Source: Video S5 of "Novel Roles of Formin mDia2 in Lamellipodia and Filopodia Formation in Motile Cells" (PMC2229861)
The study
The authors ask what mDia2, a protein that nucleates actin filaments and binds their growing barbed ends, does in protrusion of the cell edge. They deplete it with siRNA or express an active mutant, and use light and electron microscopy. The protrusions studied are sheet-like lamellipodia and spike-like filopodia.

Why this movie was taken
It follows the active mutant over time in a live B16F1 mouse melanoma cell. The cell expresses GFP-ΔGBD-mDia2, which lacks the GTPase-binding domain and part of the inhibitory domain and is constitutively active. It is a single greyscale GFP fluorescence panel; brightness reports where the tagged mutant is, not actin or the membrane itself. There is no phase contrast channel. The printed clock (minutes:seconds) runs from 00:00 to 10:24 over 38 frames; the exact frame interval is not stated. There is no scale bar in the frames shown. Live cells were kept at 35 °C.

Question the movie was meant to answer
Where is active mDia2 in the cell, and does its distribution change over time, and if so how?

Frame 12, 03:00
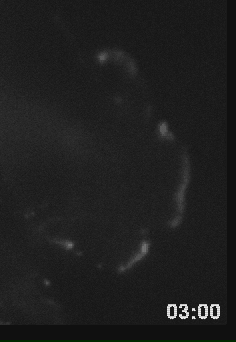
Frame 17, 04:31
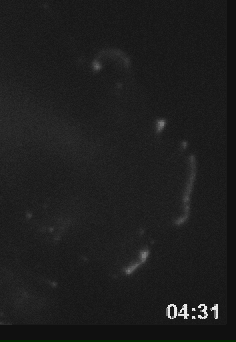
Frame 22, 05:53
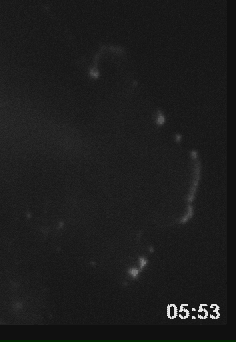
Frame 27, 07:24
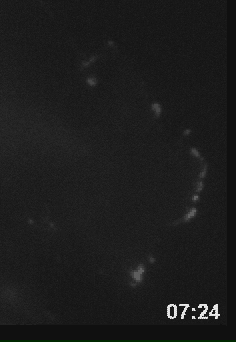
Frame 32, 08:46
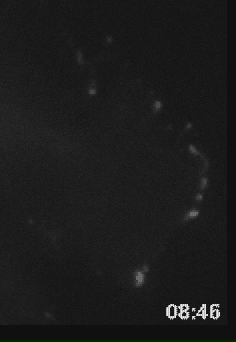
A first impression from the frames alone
A labelled tip travels cellward for about seven minutes, then makes a U-turn and elongates sideways and outward from a nearly fixed base. Frames: the end focus moves steadily cellward from about 02:11 to 09:18 and stays the brightest label in its region. It then turns sideways and finally outward. From about 09:35 its faint tail runs to a nearly fixed far point, and the head's distance from that point seems to grow as it swings, fastest in the last step. Knowledge: formins stay at barbed ends, which normally face the outer membrane, so a long inward run is unexpected. Retrograde flow could carry the cluster inward but does not easily explain the later turn and lengthening. Inference: a barbed-end bundle may have bent or been turned over into the cell or onto its dorsal side and kept growing, so the notes' pivoting may be pivoting plus elongation. A deepening membrane indentation is the main alternative.

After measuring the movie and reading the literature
A formin-tipped spike drifts back, then swings round
In one melanoma cell, a bright spot of active mDia2 at the side of the cell's front slides slowly backwards for several minutes, then swings sideways while its short glowing tail lengthens; it is most simply read as a loosely held filopodium, a kind of spike this mutant is already known to make.

What cannot be tested comes first. The movie shows only tagged mDia2, so there is no view of the membrane, the actin shaft or height, and everything below concerns one cell.

Active mDia2 starts as bright lines on the cell edge. At the upper segment, the end nearest the cell body becomes a bright spot that slides back along the side of the protruding sheet while the line behind it fades. It covers about 44 pixels in 25 frames at a nearly even pace, then turns sideways and outward. The cell body shifts only a few pixels, so drift is not the cause. Of four spots followed, two make this hook, both from the same arc.

A short tail, visible before the turn, swings almost 90 degrees over the last six frames. I first judged its lengthening unreliable. A joint fit of head and tail overturned that: the visible tail grows from 12.5 to 20.3 pixels, about 0.7 micrometres, while planted tails of constant length stay constant. The far end is not fixed; it moves about 7 pixels. And the glow is mDia2, not the shaft, so label spreading along an unchanged shaft, or a change of focus, could look like growth. The path also runs through a dim cleft beside the cell body, so entry into the cell is not shown.

The simplest account is a filopodium formed at the side of the sheet, swept slowly rearward, then swinging because it is loosely held. The run, about 0.6 micrometres per minute (0.9 if Fig 8A's time labels hold), is several times slower than these filopodia protrude and within reported retrograde flow. That favours transport over tip growth for the run, but flow was not measured here.

The full hook appears in none of the five other movies opened, three of which are too short. In one of them, Video S3, phase images show labelled filopodia pointing cellward and swinging. Fig S5 shows an edge line becoming a side and then a dorsal filopodium. The text calls such filopodia flexible and unattached and says some move to the dorsal surface. So a tip pointing cellward needs no new polarity rule: the whole filopodium can turn over. Sweeping filopodia and sharp changes of direction are known elsewhere.

A folded or notched edge remains the main rival. What I did not find in the paper is the tracked hook and the tail measurement: a single-cell case of known behaviour, of low interest.

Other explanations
1. Edge fold or deepening side notch, with the later tail being edge seen in profile: 0.25. For: the head ends a continuous curved edge line until about frame 24, and follows the cleft. Against: free dot from frame 26, and the tail swings like a rod. A membrane label is the needed test and cannot be run.
2. First reader's version, an inverted bundle that kept growing: the ~0.2 already counted above is for true growth in frames 33-38. For: projected length 12.5 to 20.3 px, ~0.7 um, while planted constant tails stay constant; tail amplitude times length rises from ~115 in frame 33 to ~160 in frame 38, which goes against a fixed filopodium merely tilting in focus. Against: GFP marks the formin, not the shaft, so label spreading from the fading head (sum 881 to 592) along a constant shaft would look the same; the far end moves; defocus is uncontrolled. Continued growth during the earlier inward run is not shown.
3. Vesicle or internalised cluster with a comet tail: 0.05. Against: continuous origin in the edge line, slow straight motion.
4. Drift, bleaching or splice: under 0.02.
The remainder is unassigned.

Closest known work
Nearest: PMC2229861 (source, opened in parts). Same mutant and cell type; lateral filopodia translocate to the dorsal surface. What is left as new is only the measured hook and the tail lengthening, in one cell.
PMC8960877 (opened, passages): filopodia sweep and rotate about their base (0.4 +/- 0.4 deg/s), bend and buckle; same pivoting (~1 deg/s here), but other cells, 3D imaging, no mDia2 label.
PMC7296148 (opened, passages): actin bundles drift laterally with retrograde flow and can buckle, break and move on at a changed angle; fibroblasts, no formin tip.
PMC5651867 (opened, passages): myosin X at filopodial tips retracts, then extends in a sharply new direction; similar sequence, different protein.
PMC10047565 (opened, passages): B16-F1 cells without capping protein have dynamic peripheral and dorsal filopodia; no such tracking in the passages read.
PMC2682576 (opened, passages): I-BAR-induced filopodia in B16F1; not closely related.

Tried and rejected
My own first verdict that tail growth was unreliable: overturned by the joint fit with planted controls. Drift: ~4-5 px against 44 px. Fixed base: far end moves ~7 px. Placing the head on or off the lamella from side contrast: too weak or contaminated by the arc. Automated tracking of the S3 inward tip: jumped between structures, so S3 was judged by eye. Faint inner dot moving outward, contrast mostly 4-10 grey levels: not pursued.

